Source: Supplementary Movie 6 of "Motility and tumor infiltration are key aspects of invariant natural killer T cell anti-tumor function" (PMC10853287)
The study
The authors use two-photon intravital imaging through a dorsal window chamber in living, anaesthetised mice to follow invariant natural killer T (iNKT) cells in subcutaneous tumours, and test what tumour cells and other immune cells do to their behaviour.

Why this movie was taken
It tests the adhesion molecule VCAM1 on tumour cells. Wild-type mice carry MC38 tumours made of control cells (NTC, scramble shRNA; left panel) or Vcam1-knockdown cells (shVcam1; right panel); injected cell numbers were chosen to give tumours of similar size. Tumour cells express mCherry (red). iNKT cells expanded in culture express GFP (green) and were injected beside the tumour on day 8; the window was implanted on day 10. Fields lie about 50-150 µm from the tumour edge. The printed clock (h:mm:ss) runs from 0 to 19 min 5 s over 300 frames, about 3.8 s apart by that clock (the methods state 2.5 s). Scale bar 20 µm in each panel.

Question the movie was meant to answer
How do transferred iNKT cells move inside the tumour, and does this differ between control and Vcam1-knockdown tumours?

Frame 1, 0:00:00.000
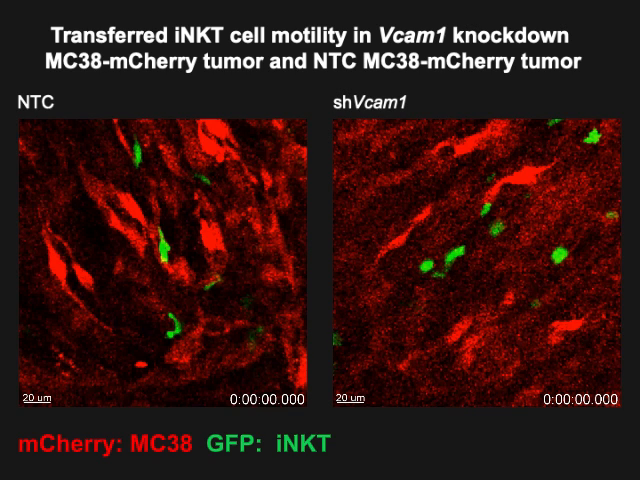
Activated iNKT cells have entered two living MC38 tumours, where they must find paths between tumour cells, matrix and vessels. These T cells carry a semi-invariant receptor for lipids presented by CD1d. T cells generally crawl by pushing actin forward at the front and contracting myosin at the rear, and integrins can grip the surroundings. VCAM1 is the ligand for one such integrin, VLA-4 (α4β1), which activated T cells usually carry. Tumour-cell VCAM1 could therefore give iNKT cells traction or hold them in place, and lowering it in the tumour cells alone tests which.

In both fields the mCherry-expressing tumour cells are spindle-shaped and roughly aligned, so the tissue probably offers oriented tracks; brightly labelled cells are sparser in the knockdown field. In the control tumour, several GFP-expressing iNKT cells are drawn out thin, one to about 25 µm and ending against a tumour cell, another bent into a hook. In the knockdown tumour, several are compact and rounded, about 10-12 µm across, although one is elongated and bent and another has a ragged outline. Stretched cells may be crawling, squeezed or tethered, and round ones may be resting, weakly attached or seen end-on. One frame cannot separate these possibilities or show speed.

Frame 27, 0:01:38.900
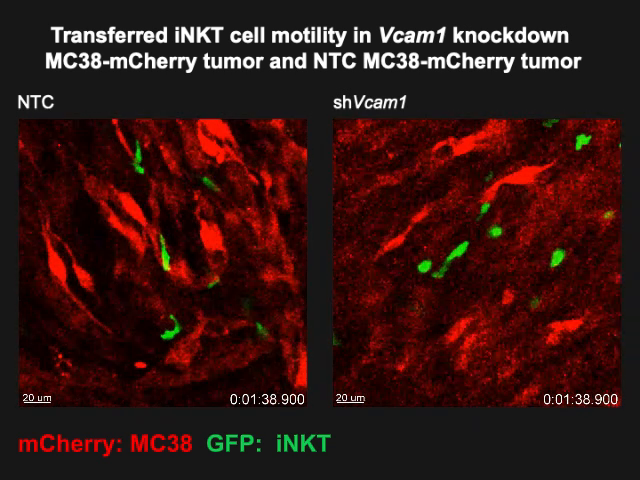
Over these 99 seconds the iNKT cells in both tumours mostly remodel their shape and change position little, while the tumour cells hold still as landmarks. In the control tumour, the thin central cell slides about 5 µm lengthwise toward the tumour cell at its lower end, roughly 3 µm/min. The upper cell extends its lower tip along neighbouring tumour cells, and the hooked cell gathers more of its body into the bend without leaving. This fits actin-driven crawling through narrow gaps, possibly with integrin grip.

In the knockdown tumour, the ragged cell keeps changing its outline and shifts about 7 µm, so it can still protrude and move. The compact cells stay within a few micrometres of where they began; the bent cell fills out its thin lower arm, though a second cell lying there is possible. So roundness here goes with little travel, but one active exception and the short interval leave VCAM1's role undecided.

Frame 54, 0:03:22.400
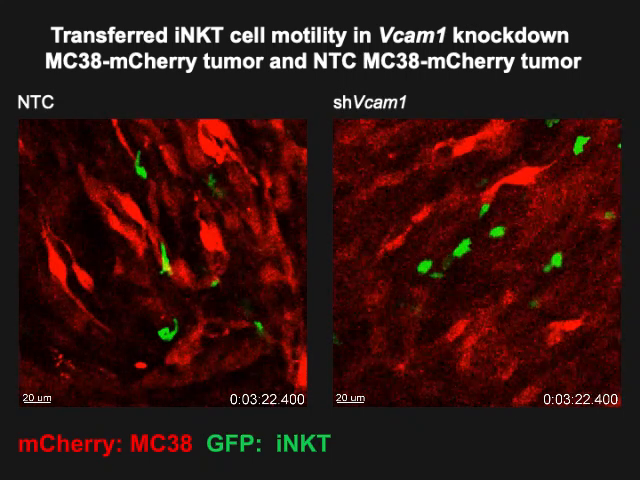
The iNKT cells crawl slowly by cycles of protrusion and contraction, and two control cells are keeping a direction. In the control tumour, the upper cell thickens at its lower end while its thin upper end draws in, so its centre moves about 6 µm in 104 seconds, a crawling step probably completed by myosin contraction at the rear. The central cell also draws down from above, about 4 µm, while its lower end stays against the tumour cell, where the GFP and mCherry signals overlap; this suggests close contact or overlap in depth, and cannot by itself show VCAM1 binding. Each has now moved about 10 µm since the start. The hooked cell stays curled, with more of its body in the bend.

In the knockdown tumour, one compact cell pushes lobes from its lower side from about 2:30, so roundness was not a fixed state. The bent cell gathers into its upper body as the connection to its lower arm fades, leaving a small separate patch: a thin tail, or the second cell suspected earlier. The ragged and bent cells have shifted 8-10 µm since the start, but the compact cell near the bent cell and the one at a tumour-cell tip have hardly moved. Low tumour VCAM1 therefore does not abolish shape change or slow crawling.

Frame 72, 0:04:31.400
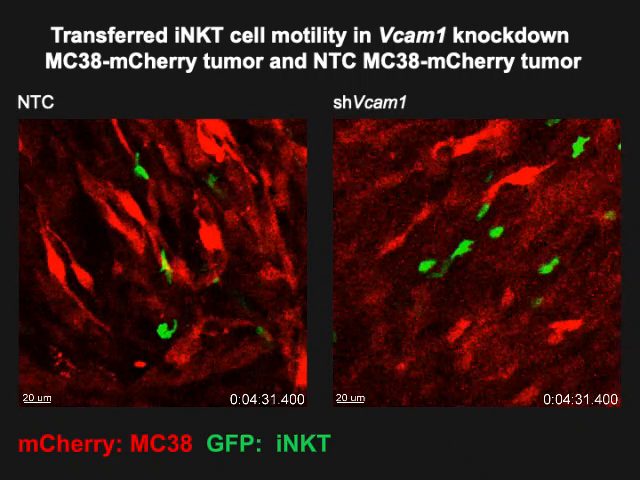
A complete crawling step stands out in the knockdown tumour. The compact cell that had pushed out a blunt lobe now shifts its body into it: the lobe enlarges until the cell looks two-lobed around 3:57, then most of the GFP-filled volume passes forward and the old rear shrinks. The cell's centre advances about 6 µm in 69 seconds, probably by actin-driven protrusion followed by rear contraction; the waist suggests a tight gap. Low tumour-cell VCAM1 therefore does not prevent a full step, and other ligands or simple confinement could supply traction. The bent cell draws out its lower end again toward the faint patch and dim signal bridges them, favouring a thin arm near the edge of focus, though a second cell remains possible.

In the control tumour, the upper cell creeps only about 2 µm, trailing its thin upper end. The central cell extends a narrow tip along the tumour cell it overlaps and moves about 4 µm. It has now held one direction since the start, about 13 µm in 4.5 minutes, which is slow but persistent crawling at 3 µm/min. The hooked cell reshapes in place.

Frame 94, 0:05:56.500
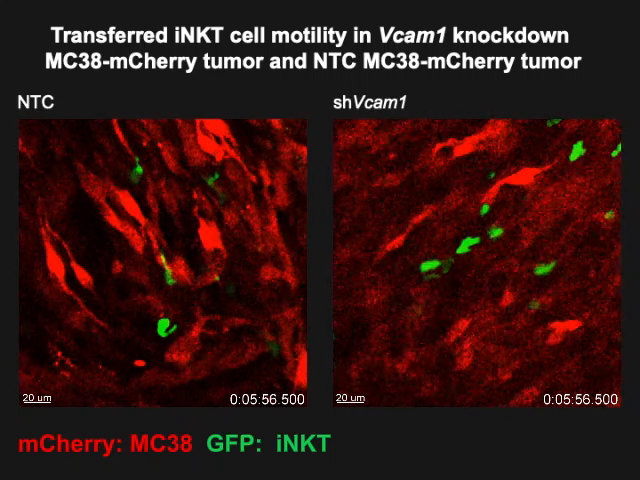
The control tumour gives the fastest movement so far. Near its lower edge, a faint cell stretches and then gathers at its far end, its signal shifting roughly 15 µm in 85 seconds, about 10 µm/min; another dim patch shifts in a different direction. Both lie near the limit of focus, so different parts of a slower cell could be coming into view. The central cell keeps crawling in its original direction: its ends move only 2-4 µm, but its volume shifts about 5 µm into the narrow tip laid along the tumour cell, leaving a thin rear. Rear contraction probably drives this. The upper cell pushes out a dim, broad lobe at its lower end while its bright part shrinks; since the tumour cells keep their focus, it is probably turning into the depth of the tissue. The hooked cell draws its arm in and thickens without leaving.

In the knockdown tumour, the bent cell pulls up its lower end and advances about 5 µm, while the compact cell that had stepped and the ragged cell shift 3-4 µm. The dim patch persists beside a neighbouring compact cell, weakening my reading of it as the bent cell's arm. The neighbour ahead of the bent cell and the cell at the tumour-cell tip stay put. Tumour-cell VCAM1 supporting travel is now plausible, but unproven.

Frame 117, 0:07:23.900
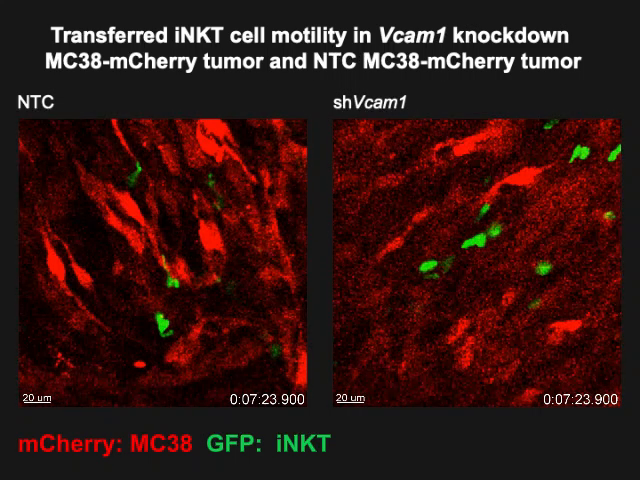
In the knockdown tumour, the bent iNKT cell makes a clear crawling step. It moves about 7 µm in 87 seconds, roughly 4-5 µm/min, along the tissue grain until its front meets a neighbouring iNKT cell that barely shifts. Low tumour-cell VCAM1 still permits traction, perhaps from other ligands or confinement; meeting a neighbour could be chance. The dim patch stays behind as the bent cell leaves, so it is probably a separate cell rather than an arm. Another elongated cell rounds up, and the ragged cell forms two lobes, both nearly in place.

In the control tumour, the hooked cell opens its curl and stretches upward, keeping a small foot below, probably by renewed actin-driven protrusion. The central cell gathers its volume into a broader lower end, a further 5 µm, leaving a thin strand overlapping the tumour cell; it has crawled about 23 µm from its start. A smaller cell above another tumour cell, branched at its rear, sends a dim lobe about 9 µm further toward that tumour cell, probably probing a narrow path before its body follows. The faint cell near the lower edge pauses, moving only 1-2 µm. Each field now holds one iNKT cell that has travelled about 20 µm, so no clear control advantage appears here.

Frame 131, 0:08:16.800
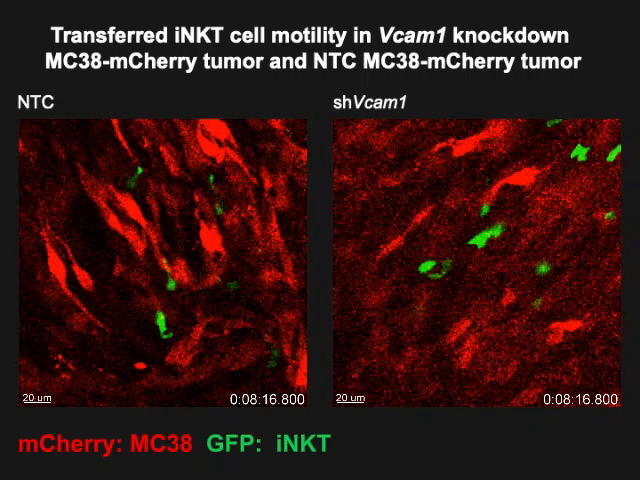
The main step of this interval belongs to the smaller control cell above a tumour cell. Most of its GFP-filled volume passes from its branched rear, through a thin strand, into the lobe it had sent ahead: the bulk of the signal shifts about 17 µm in 53 seconds while both ends stay visible. This looks like the cell body being squeezed through a tight gap, probably pushed by rear myosin contraction, although two cells near the focal plane could mimic it. The hooked cell narrows into a straight column above its persistent foot, which may be an anchor. The central cell pauses at its tumour cell and slims its lower end, and the upper cell continues to dim.

In the knockdown tumour, two iNKT cells meet more closely. The bent cell's rear advances about 6 µm while the neighbour's far edge hardly shifts, and the dim gap between them fills until their GFP signals merge. The bent cell is probably still pushing forward and has pressed against or slid over its neighbour; shared GFP cannot show adhesion or fusion. The dim patch beside the other compact cell brightens into a crescent around it, probably a second cell curving along it. The ragged cell recasts its two lobes into several short points without leaving.

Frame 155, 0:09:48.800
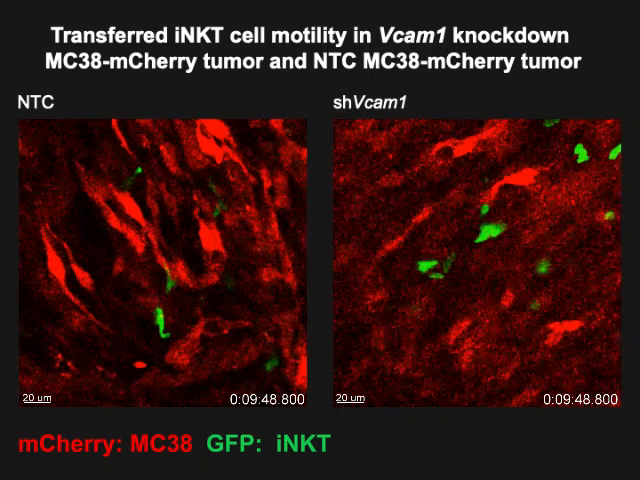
Two control iNKT cells move on while most others reshape where they are. The cell that had squeezed its body forward now draws in what remained behind: its upper end thins to a strand and its trailing signal retreats by nearly 20 µm, completing the step begun earlier. The faint cell near the lower edge, after its pause, shifts another 9 µm, roughly 6 µm/min. Such bursts and pauses are typical of T cells crawling through dense tissue. The hooked cell lengthens slightly upward while keeping its foot, supporting but not proving anchorage there. The central cell thins and dims beside its tumour cell, probably by moving in depth.

In the knockdown tumour, the touching pair stays merged but becomes more compact: its blunt, notched rear narrows to a taper and advances 5-6 µm, while the leading edge hardly gains. Rear contraction probably pushes the bent cell harder against its neighbour or over it. The compact cell beside the crescent broadens from an oval into a wedge without moving away, and the crescent separates into two fainter pieces. The ragged cell folds into an arch with two short legs, still in place. More control than knockdown cells travel here, although confinement or attachment could restrain cells in both tumours.

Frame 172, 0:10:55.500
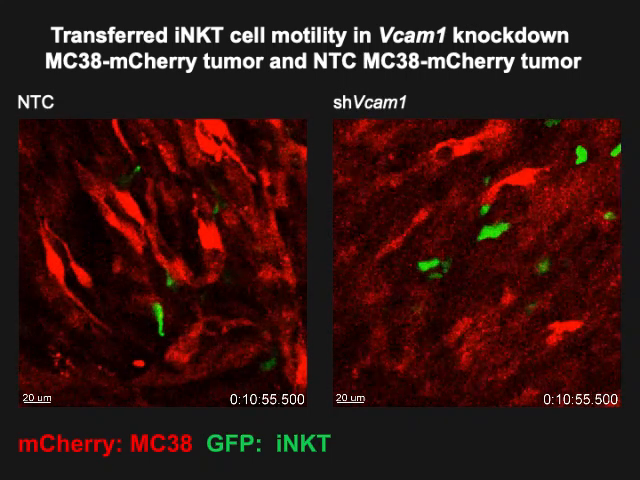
The iNKT cells mainly pull in their protrusions and become more compact over these 67 seconds, again without sustained travel in either tumour. In the knockdown tumour, the ragged cell draws in the two legs of its arch and ends as a smooth, kidney-shaped body in the same place, probably through cortical myosin contraction. The touching pair smooths into one elongated shape and advances 2-4 µm at both ends along the tissue grain, so it creeps on slowly. The wedge-shaped cell narrows again, and the nearby fragments draw closer to it without revealing whose they are. A faint GFP patch beside a tumour cell process, seen from the start and then almost lost, brightens again, so a cell or protrusion there probably moves in and out of the focal plane.

In the control tumour, the hooked cell's upper end gains about 3 µm while its sideways foot shrinks to a taper. I had suggested that the foot was an anchor; a trailing rear now fits equally well, although its tip still has not clearly left. The central cell's visible signal shortens beside its tumour cell. The cell that had squeezed forward above a tumour cell pauses, still trailing a thin strand. Reshaping without much displacement is common to both tumours here.

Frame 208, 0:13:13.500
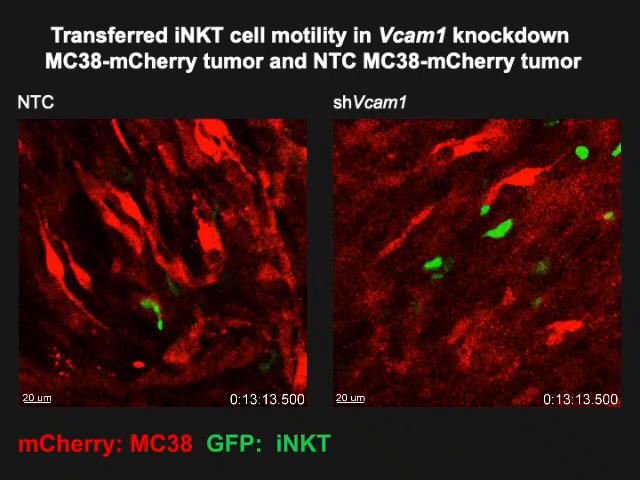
Control iNKT cells turn and advance while one knockdown cell gives up its protrusions. In the control tumour, the cell above a tumour cell pulls in its strand and threads a narrow tip about 12 µm down that cell's flank. Its visible signal drops to less than half at the narrowest moment, probably because it is squeezing partly out of the focal plane. The hooked cell swings its upper end sideways by about 10 µm, re-forming a bend, while its lower end draws up 5-6 µm. The earlier foot has therefore behaved as a trailing rear, not a lasting anchor. A narrow waist between the two parts suggests squeezing past matrix or an unlabelled cell. The upper cell breaks into two faint patches and nearly disappears while the tumour cells stay sharp, so it has probably forked and moved in depth.

In the knockdown tumour, the once-ragged cell rounds into a smooth ball shortly after 12:04 and stays there, probably as cortical myosin tension dominates without a leading protrusion. The touching pair keeps creeping: its tapered rear advances about 6 µm and its front 4 µm. The compact cell at the tumour-cell tip briefly extends downward and withdraws, as it has before, without leaving. Crawling and probing persist in both tumours.

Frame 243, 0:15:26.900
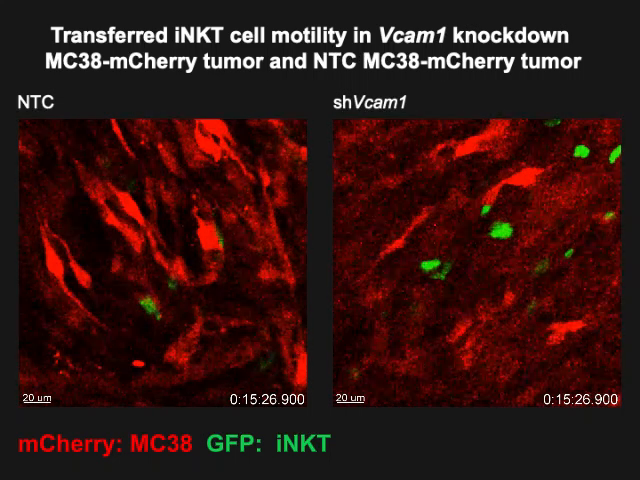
The iNKT cells mainly pull their rears in, and for one control cell this completes a long step. Beside a tumour cell, GFP signal shortens from above as it fills the narrow tip laid along the flank, and the bulk of it moves about 20 µm downward in 133 seconds, about 9 µm/min. The continuous track from above the tumour cell supports one cell creeping along that surface. The hooked cell's lower part thins, then draws up about 7 µm into the upper body, supporting its reading as a trailing rear. Its overall dimming also suggests some movement in depth.

In the knockdown tumour, the touching pair stops advancing: its front draws back 2-3 µm while its tapered rear thins to a spike and is pulled in, leaving a nearly round mass about 16 µm across. Either the front is blocked or polarity is fading. The once-ragged cell stays rounded in place, and the fragments beside another compact cell rejoin into a crescent. A small GFP patch emerges from about 13:30 and brightens, probably a cell or protrusion entering focus. Contraction in both tumours argues against it requiring normal tumour-cell VCAM1, but the only long step here is in the control field.

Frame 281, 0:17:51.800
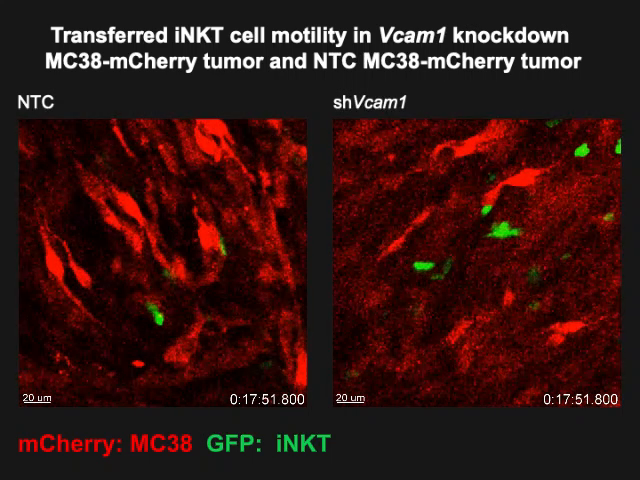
Several iNKT cells now protrude again after the contraction, and two control cells reverse direction. The hooked cell brightens and its centre shifts about 9 µm back downward, with the part I called a trailing rear now leading, so it has either reversed polarity or tilted through the focal plane. The central cell, which had crawled about 29 µm one way, also moves back about 9 µm along its tumour cell and begins to brighten. T cells can reverse by building a new actin front at the old rear; staying on the same tumour cell suggests that its surface, or the gap beside it, is the track. GFP on the other tumour cell's flank moves a further 6-7 µm down it.

In the knockdown tumour, the rounded touching pair broadens from about 16 to 25 µm and develops pointed sides, one extending away from its old rear, so loss of polarity was temporary. Renewed actin protrusion is likely, but the two cells' contributions cannot be separated. The compact cell flattens and moves about 5 µm away from the crescent, roughly 2 µm/min, opening a gap; this favours the crescent being a separate cell. The once-ragged cell gains small corners but stays put. Repolarisation occurs in both fields, so it does not need normal tumour-cell VCAM1.

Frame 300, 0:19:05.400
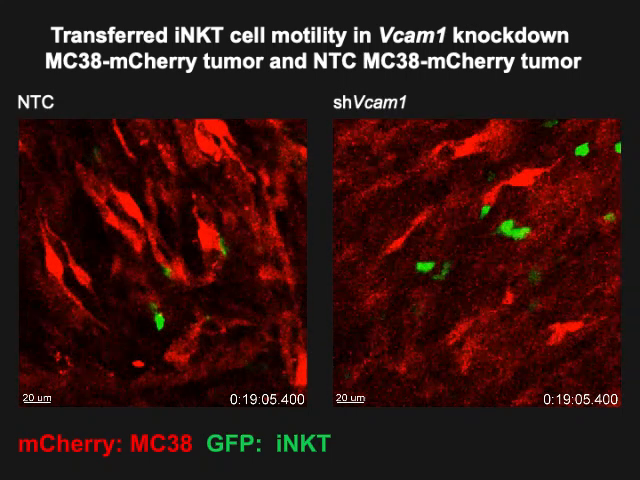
The touching pair in the knockdown tumour turns its renewed protrusion into a real crawling step. Its leading side advances about 6 µm in 74 seconds while the opposite side stretches into a thin tail that is then mostly pulled in, so the rear catches up at roughly 6 µm/min. This fits actin pushing in front and myosin retracting behind. A notch now separates two lobes, either the two cells becoming distinguishable or one body bending around an obstacle. The compact cell beside the crescent drifts back about 2 µm and thickens, while the once-ragged cell stays put.

In the control tumour, the hooked cell's lower end gains another 3-4 µm as its upper part thins and dims. This favours reversed polarity over tilting. The central cell moves back another 2 µm and brightens, while the cell on the tumour-cell flank stops and gathers into a compact, bright body.

By the end, iNKT cells crawl, turn and stall in both fields, so lowering tumour-cell VCAM1 has not abolished traction; host-cell VCAM1 or other ligands may supply it. Yet nearly every control cell that could be followed left its place at some time, whereas most knockdown cells did not. These two fields hint at a difference but cannot settle it.

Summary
INKT cells crawl through living tumours by alternating protrusion and rear contraction, probably driven by actin and myosin, between tumour cells that stay nearly still. Movement comes in bursts separated by probing, stalling and turning. In the control tumour, the central cell crept about 29 µm along a tumour cell by 13:13 to 15:27, then came back about 11 µm. A smaller cell squeezed its body forward (8:17) and ran down a tumour cell's flank (13:13 to 17:52), about 50 µm in all. A faint cell near the lower edge moved about 22 µm in bursts. The upper cell moved about 15 µm, then sank from view. The hooked cell uncurled (7:24), drew up its rear (13:13 to 15:27), then pushed back down, ending about 10 µm from its start.

In the knockdown tumour, the compact cell took a full step by 4:31 and later faded after drifting about 23 µm. The bent cell met a neighbour (7:24 to 8:17); the pair crept on, rounded by 15:27 and protruded again by 19:05. The bent cell's signal travelled about 45 µm, or 2.4 µm/min, if it remained the rear lobe of the pair. The ragged cell shifted about 15 µm by 5:56, rounded shortly after 12:04 and stalled.

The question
Partly. Transferred iNKT cells move slowly and intermittently in both tumours. In the control tumour, five of six cells that could be followed moved 15 µm or more from their start at some time. In the knockdown tumour only three did, while about six, including the compact cell beside the crescent and the one at the tumour-cell tip, stayed within about 7 µm. Automatic tracks give median path speeds of about 2.5 µm/min (7 tracks) and 1.7 µm/min (10 tracks); an apparently stationary cell scores 0.8, and the interior of an unmodified MC38 tumour in another movie of the study gives 2.6 (5 tracks). This hints that tumour-cell VCAM1 supports movement. Tumour landmarks stay sharp throughout, so cells that faded probably moved in depth. The knockdown steps at 4:31, 7:24 and 19:05 show that knockdown does not abolish crawling. One field each cannot establish a difference.

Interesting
First, the knockdown pair stays together from about 8:17 to the end, although the neighbour had barely moved before contact. Its area stays larger than the bent cell alone, so two cells are likely. They may adhere, or one may push or slide over the other. Confidence in lasting proximity is moderate, in adhesion low. iNKT cells in two colours, imaged in three dimensions, would separate them.

Second, the compact cell and crescent enclose a dark space and remain neighbours to 19:05, the crescent hardly moving. They could be gathered around an unlabelled cell, perhaps a macrophage presenting lipid on CD1d. In the liver, strong CD1d antigen makes crawling iNKT cells stop (PMC7797696), so staying put may mean recognition rather than lost traction. This is a guess; labelling macrophages and vessels, then blocking CD1d, would test it.

Third, one control cell probably used a tumour cell's surface as a track. Its signal can be followed without a gap from above that cell, through two narrow squeezes (8:17 and 13:13), to its flank. Confidence that it is one cell is fairly high, in VCAM1 dependence low. Tumour VCAM1 can also help other tumours evade T cells (PMC9735769), so easier movement need not mean better attack. Volumetric tracking with VLA-4 blockade, compared in both tumours, would test the route.

